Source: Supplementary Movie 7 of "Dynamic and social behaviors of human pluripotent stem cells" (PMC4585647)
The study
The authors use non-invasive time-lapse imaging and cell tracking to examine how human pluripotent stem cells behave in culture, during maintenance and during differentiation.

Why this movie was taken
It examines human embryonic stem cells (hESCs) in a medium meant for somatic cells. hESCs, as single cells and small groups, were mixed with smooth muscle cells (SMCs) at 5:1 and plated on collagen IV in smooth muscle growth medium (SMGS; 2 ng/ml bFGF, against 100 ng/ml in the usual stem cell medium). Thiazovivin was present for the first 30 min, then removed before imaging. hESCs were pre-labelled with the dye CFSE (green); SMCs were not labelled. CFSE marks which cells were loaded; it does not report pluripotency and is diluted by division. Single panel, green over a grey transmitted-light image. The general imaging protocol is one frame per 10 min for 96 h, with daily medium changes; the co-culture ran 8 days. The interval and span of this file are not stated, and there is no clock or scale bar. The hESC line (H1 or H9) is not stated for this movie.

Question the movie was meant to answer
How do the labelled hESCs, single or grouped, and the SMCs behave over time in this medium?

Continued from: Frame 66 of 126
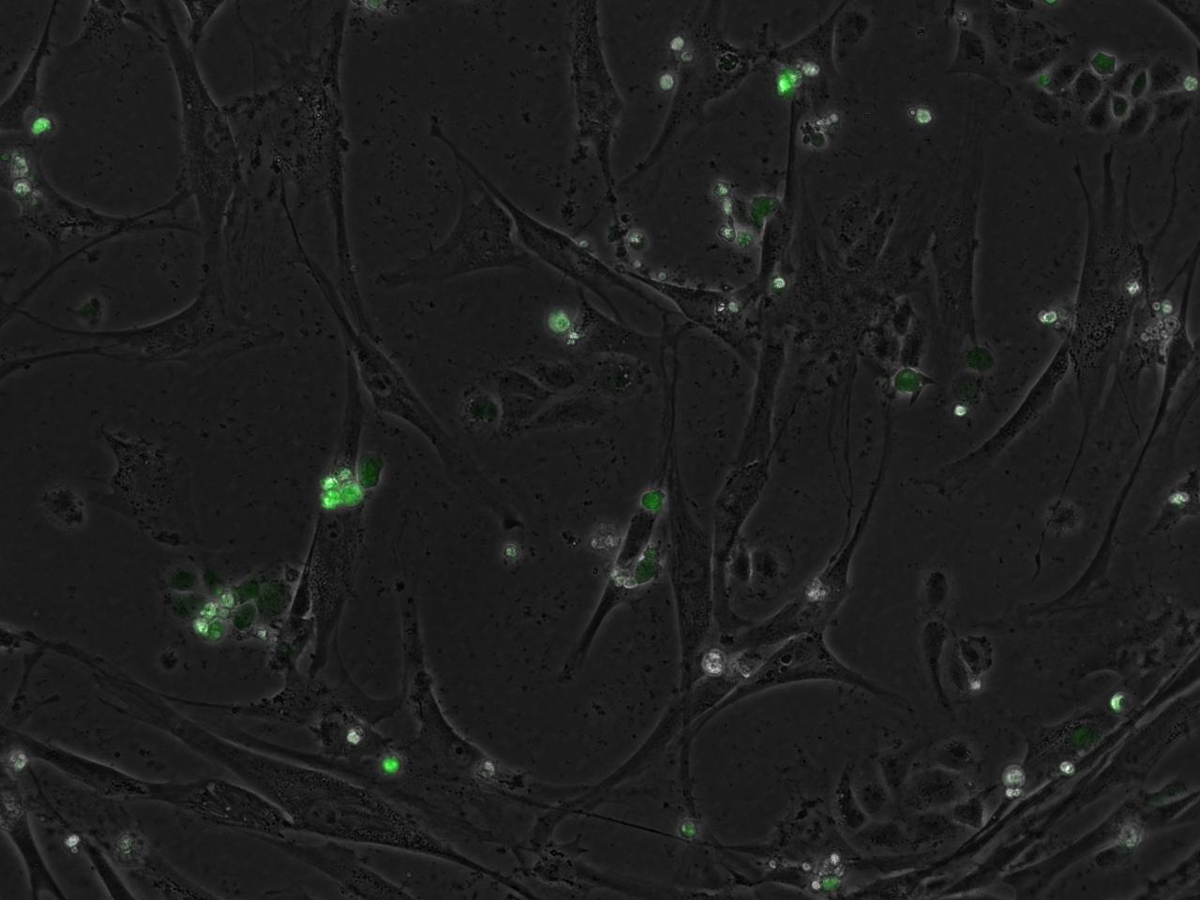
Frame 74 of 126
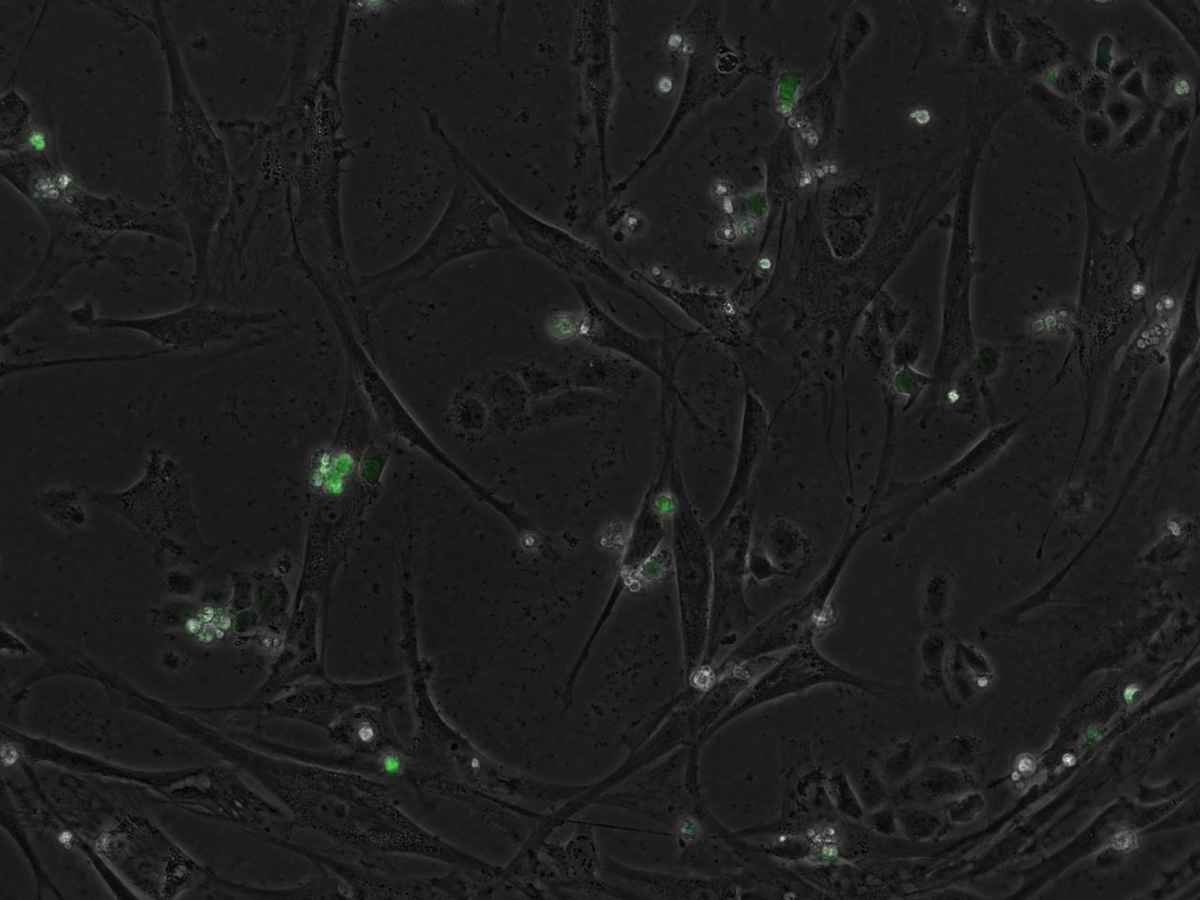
The SMCs are now converting leading-edge extension into whole-body migration, and so reshape the hESCs' surroundings. The SMC above the bright cluster slides its thick body down its process, and the tip reaches a small, faintly labelled, rounded body in the open. The body jumps by more than its own width as the tip arrives, so the process physically tugs or pushes what it touches. It is probably debris or a poorly attached cell, because an anchored hESC would resist such a light contact. On the right, another SMC crawls away from its neighbour toward the central SMCs.

The hESCs still split by grip. The labelled body among the upper SMCs changes from a compact bright cell to a longer, dimmer one, suggesting respreading, and the upper-right group keeps its close, angular contacts as its brightest member narrows. By contrast, the two-lobed hESC on the right-hand SMC becomes a grainy heap and loses most of its CFSE, fitting apoptotic breakup and leakage. CFSE also dims field-wide, so smaller losses elsewhere are not evidence of division.

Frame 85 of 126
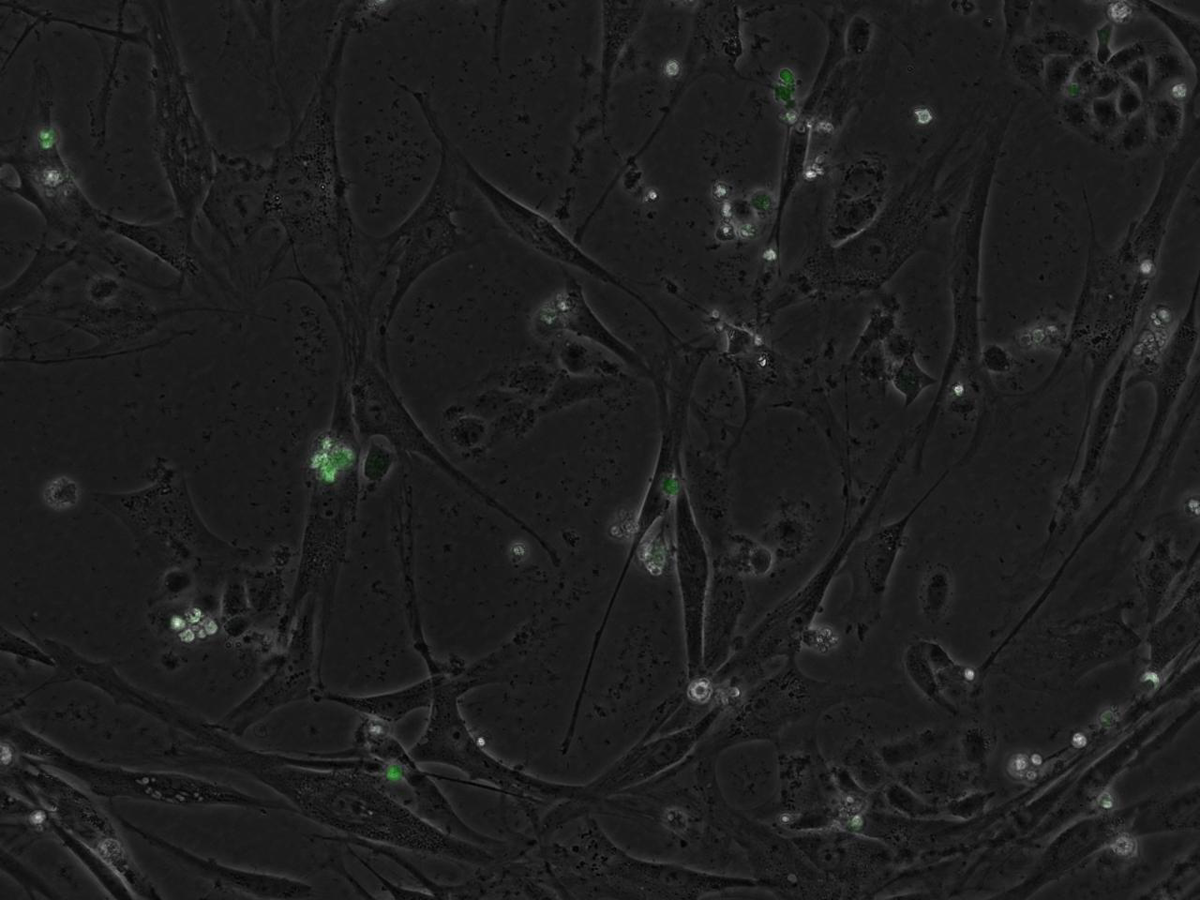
Cell–cell adhesion is holding the upper-right hESC patch together. Its members pack more tightly, with sharper shared borders, probably as junctional tension gathers them. Many outlines are distinguishable because two groups that were once separate, plus a lone CFSE-bright cell, now lie in one patch; division may add to this, but no separating daughters are clear. The CFSE-bright member, at the upper edge, narrows further, perhaps squeezed between neighbours.

Elsewhere the cells are less settled. A labelled hESC beside the central SMC is drawn into a tapered, bright-edged shape as that SMC slides away, but it keeps some CFSE, so stretching by the departing SMC fits better than apoptotic collapse. The sphere at another SMC's tip fragments as its CFSE fades, which fits apoptosis, although field-wide dimming contributes. At the left edge, a lone hESC that has stayed attached and single since the start contracts over a few frames from a flat cell to a bumpy ball. Contractile loosening of its grip is likely; respreading would show that it survives.

The SMCs explore more successfully: the central one steadily extends its thin process, and a right-hand one draws its body down, trailing a fine tail. The long left-hand SMC's tip passes the small labelled body, which slips back and stays behind, so contact neither stops an SMC nor guarantees towing.

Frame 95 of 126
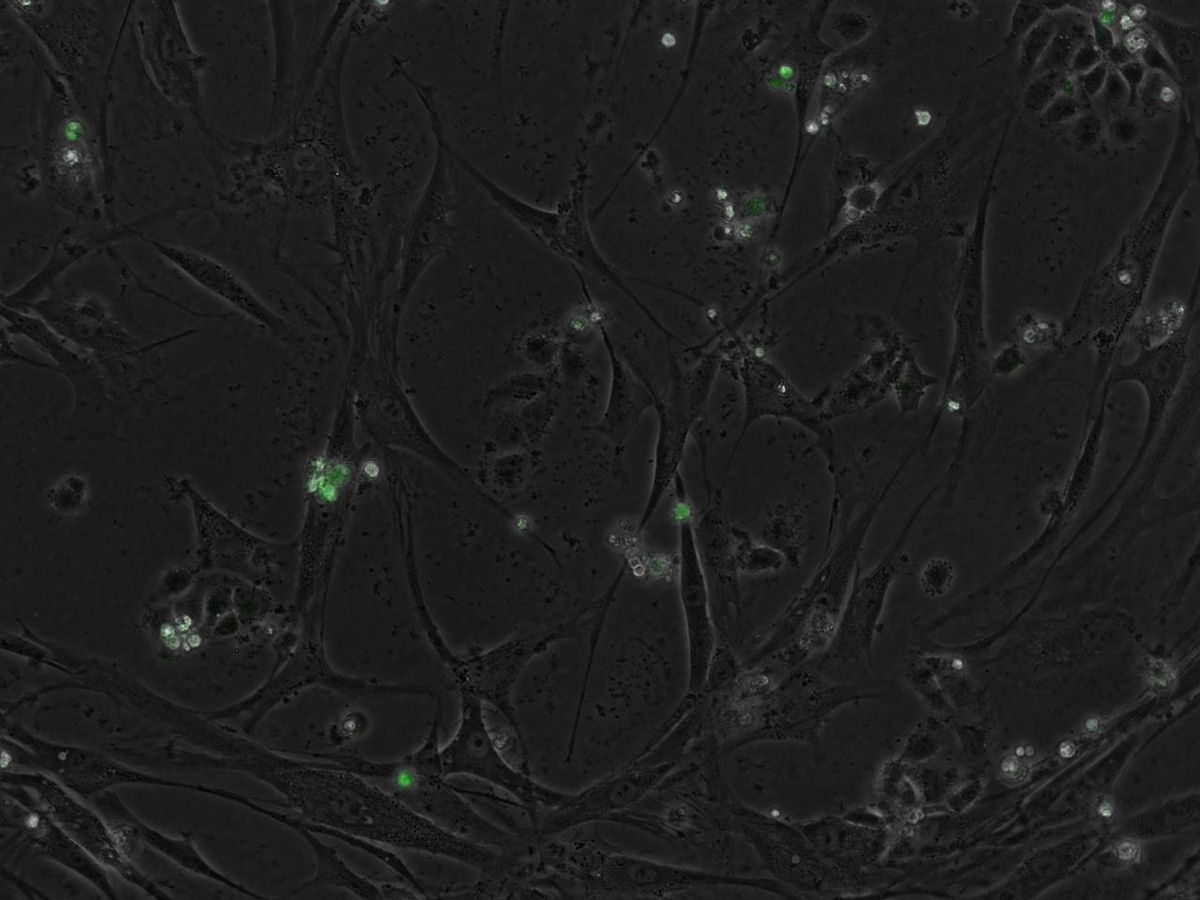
Isolated hESCs differ sharply in fate. The lone hESC beside the bright cluster keeps a smooth, oval outline for about half the interval, then abruptly blebs into a knobbly body and condenses into a small, refractile sphere. This fits contractile detachment leading into apoptosis, although respreading would still reverse that reading. By contrast, the lone hESC at the left edge, which had rounded into a bumpy ball, flattens again by the end. Isolation and rounding are therefore not enough to kill an hESC here. The hESC near the central SMC that had been stretched also recoils to a compact, weakly labelled body once it is free of the SMC.

The hESC groups hold on better. The row left of the central SMC swings into a shorter column with its cells still close, probably as traction and cell–cell adhesion realign them. The upper-right group persists, but rounded bodies gather at its upper edge, suggesting loose or dying cells shed there or arriving from outside the field.

The SMC above the central one moves its body downward and thins its rear to a tail, leaving a grainy labelled body at the tail end. A lower SMC extends a side process until it meets the central SMC's long process. Nearby, an unlabelled refractile sphere abruptly becomes a pale, granular patch that does not extend edges, so lysis is likelier than respreading.

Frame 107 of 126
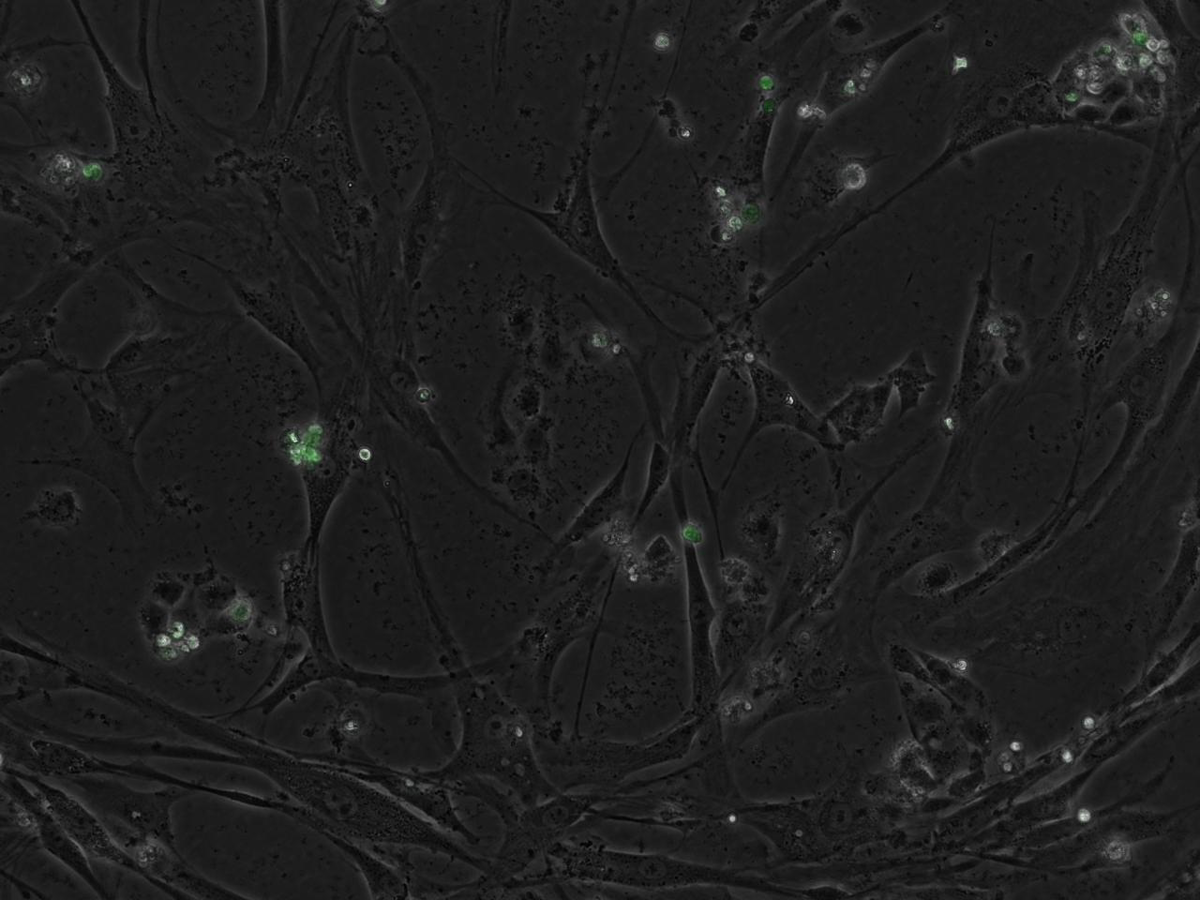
The upper-right hESC patch is being compacted while its cells stay joined. It persists as a flat sheet for most of the interval, then shrinks late as the broad edge of a neighbouring cell, probably an SMC, sweeps up to it. The lower members remain dark, angular and closely bordered; the round, refractile bodies lie mainly along the upper side, where several had already gathered and a granular clump moved in before the broad cell arrived. So the mound is best read as a squeezed sheet with loose or dying cells heaped on it, rather than a sheet that has rounded up as a whole. Junctional tension and pushing by the neighbour could both contribute. The column left of the central SMC loosens into dark, granular bodies with wider gaps, suggesting weakened contacts, and in the lower-left group a flat hESC abruptly rounds into a labelled, refractile sphere.

One SMC steadily draws a small labelled body up its process toward the cell body while the process remains extended. This refines my towing explanation: rearward actin flow or membrane transport probably carries this cargo. Near the lower-left hESC group, a broad SMC withdraws its sheet and narrows against its neighbour. A CFSE-bright sphere on the lower SMCs loses nearly all its label between two frames; lysis and detachment are both possible. The bright cluster remains labelled.

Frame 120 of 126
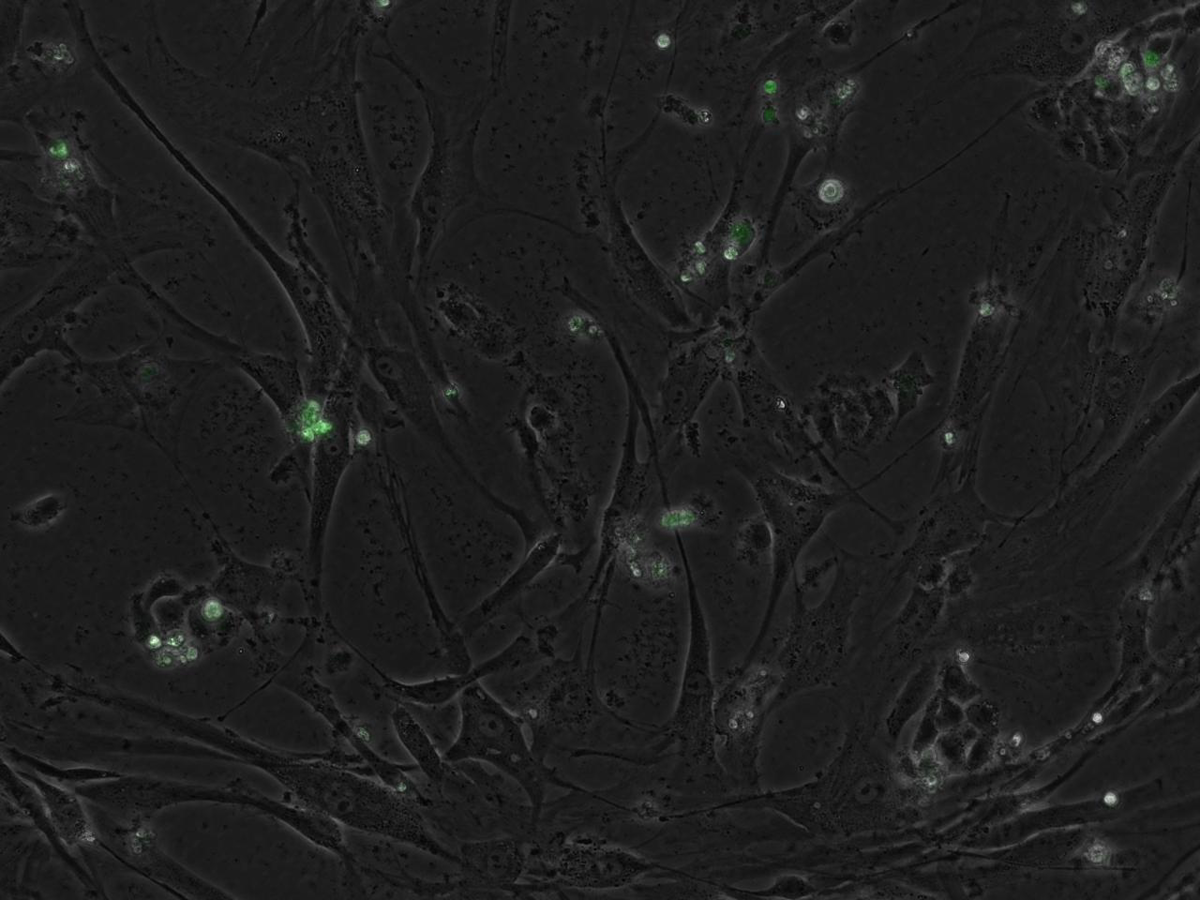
The surviving hESC groups keep or tighten their contacts. In the upper-right patch, flat, angular cells remain below the heap of refractile bodies and extend downward again by the middle of the interval, so the compaction relaxes in the anchored members. The lower-right group changes most, its loose outlines tightening late into a cobblestone-like patch with sharp shared borders, consistent with stronger cell–cell adhesion and cortical tension. This patch was assembled from several small groups, so its size does not require division; division cannot be excluded, but no daughters are clearly seen separating.

Poorly anchored cells remain unstable. The CFSE-bright hESC on the central SMC stays compact as an unlabelled body comes alongside, then quickly becomes a grainy, elongated heap across the SMC. It keeps its dye, so contraction and blebbing with an intact membrane or early apoptotic breakup are both possible. The lone left-edge hESC rounds into a bumpy ball a second time, then begins to darken again, another sign that this cycle can repeat.

Meanwhile, a long SMC from the upper left extends down to the bright cluster and its SMC, showing migration continues despite crowding.

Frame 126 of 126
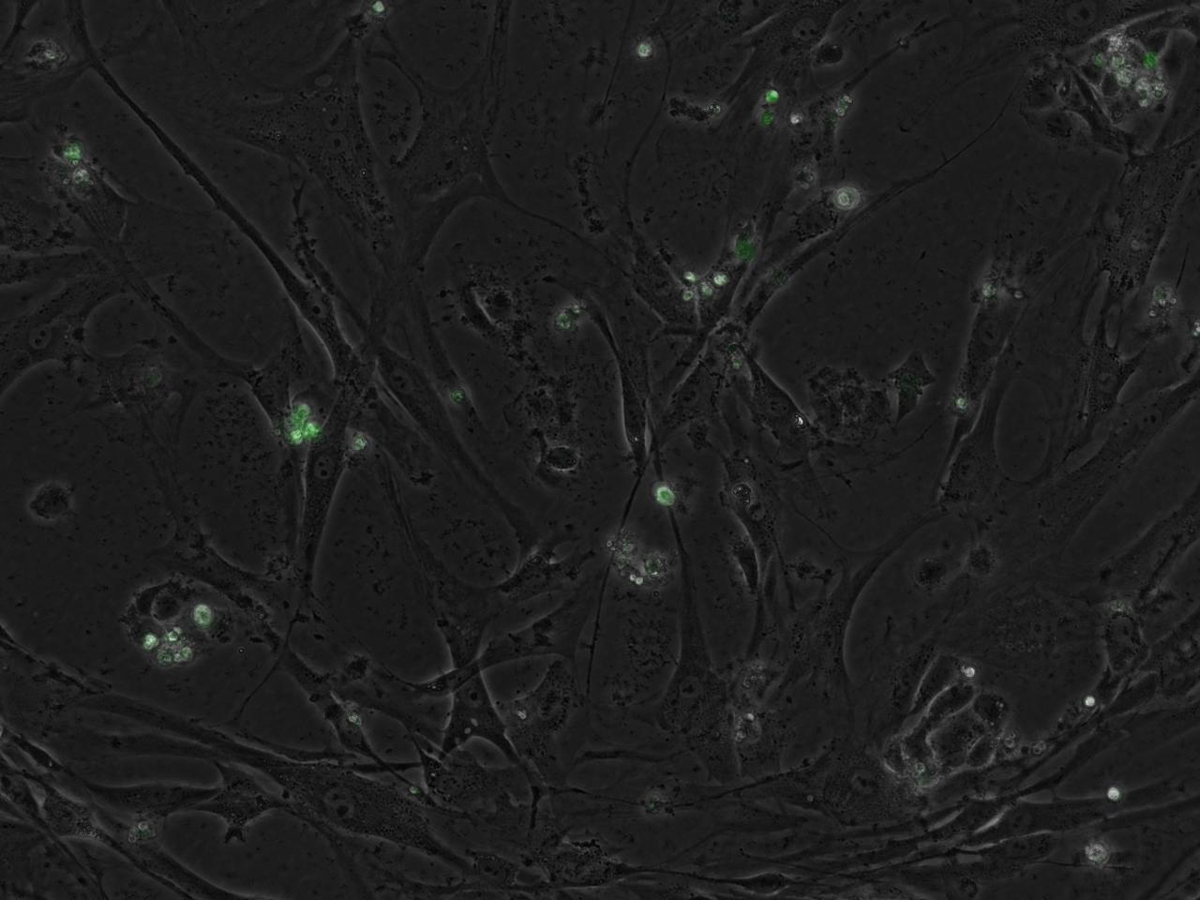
The hESCs end as small groups that still hold together and poorly spread cells that mostly hang on without expanding. On the central SMC, the CFSE-bright, grainy heap draws into a compact, round body within a few frames and keeps its dye. This favours reversible contraction over apoptotic breakup, although a condensed dying cell cannot be excluded. The lone hESC at the left edge is flat again, still attached and single.

The row right of the central SMC closes its gaps into a denser patch, probably through cell–cell adhesion. The lower-right group keeps its shared borders and only relaxes its tight cobblestone form slightly, while the upper-right group's flat members become less distinct at the end as a dark, spindly process, probably an SMC's, lies beside the mound.

The SMCs remain more mobile: one beside the central SMC narrows from a broad triangle to a slim body. Across the movie they spread and align, while the hESCs enlarge their groups mainly by joining and show no clear division. Low bFGF probably contributes, but no matched standard-medium control is shown.

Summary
Human embryonic stem cells (hESCs) and smooth muscle cells (SMCs) share collagen IV, but hESCs rely largely on contacts with one another while SMCs grip and crawl individually. No clock is shown, so times are frame numbers. At frame 1, hESCs sit as CFSE-positive singles and compact groups among well-spread SMCs. By frames 7–20, many weakly attached hESCs bleb, and some fragment or lose dye abruptly, fitting renewed actomyosin contraction and apoptosis after thiazovivin withdrawal. Others spread, elongate and contract reversibly through frames 24–66. Small groups meanwhile coalesce: by frame 52 two upper-right groups form one patch and a lower-right column and trio are joining. The upper-right patch packs tightly by frame 85, is squeezed under a heap of refractile bodies by frame 107 and partly respreads by frame 120, when the lower-right patch looks cobblestone-like. SMCs extend processes, release their rears and align, and by frame 126 they cover much more of the surface. CFSE jumps up and down across the whole field between frames, an imaging effect, on top of a long decline: most attached hESCs are nearly unlabelled by frame 74, while some rounded cells and clusters stay bright.

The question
The movie answers this partly. Single hESCs mostly stay local, cycling between spreading and rounding; many bleb or break up (frames 7–20) and one long-lasting single collapses by frame 95. Yet another single at the left edge survives the whole movie, rounding at frame 85, flattening by 96 and repeating the cycle, so isolation is not always lethal. A lone labelled cell also spreads (frame 17) and joins the upper-right group. Grouped hESCs persist and enlarge mainly by merging, probably through cell–cell adhesion. SMCs migrate, spread and align throughout (frames 41–126).

Division remains open: no daughters are clearly seen separating, but fading CFSE prevents secure identification late and the interval is unknown. Labelling is another confounder: in standard medium, a related tracer dye lowered hESC survival and mobility and delayed the first division [PMC5428844]. Without matched standard-medium and unlabelled controls or fate markers, effects of low bFGF and differentiation cannot be judged.

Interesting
1. At frame 74 one upper-right member retains CFSE while its flat neighbours have almost none. It arrived as a separate bright cell, so it probably started brighter or lost dye more slowly; dividing less is also possible. Confidence: moderate in the difference, low in its cause. A nuclear reporter, EdU and a viability dye would separate these.

2. The upper-right sheet shrinks as a broad SMC-like cell reaches it (frames 104–107), then relaxes (frame 120). SMC pushing or traction could compact hESC sheets; the refractile bodies had begun gathering earlier, so they are not simply its result. Confidence: low, from one event. Compare groups with and without SMC contact, with traction-force imaging and ROCK inhibition.

3. SMCs carry CFSE-positive bodies, and one draws a body up its process towards the cell body (frames 97–107). Rearward actin flow or early clearance of dead hESCs could explain this. Confidence: moderate for transport, low for engulfment. Confocal imaging with an SMC membrane label and a pH-sensitive dye on hESCs would test uptake.

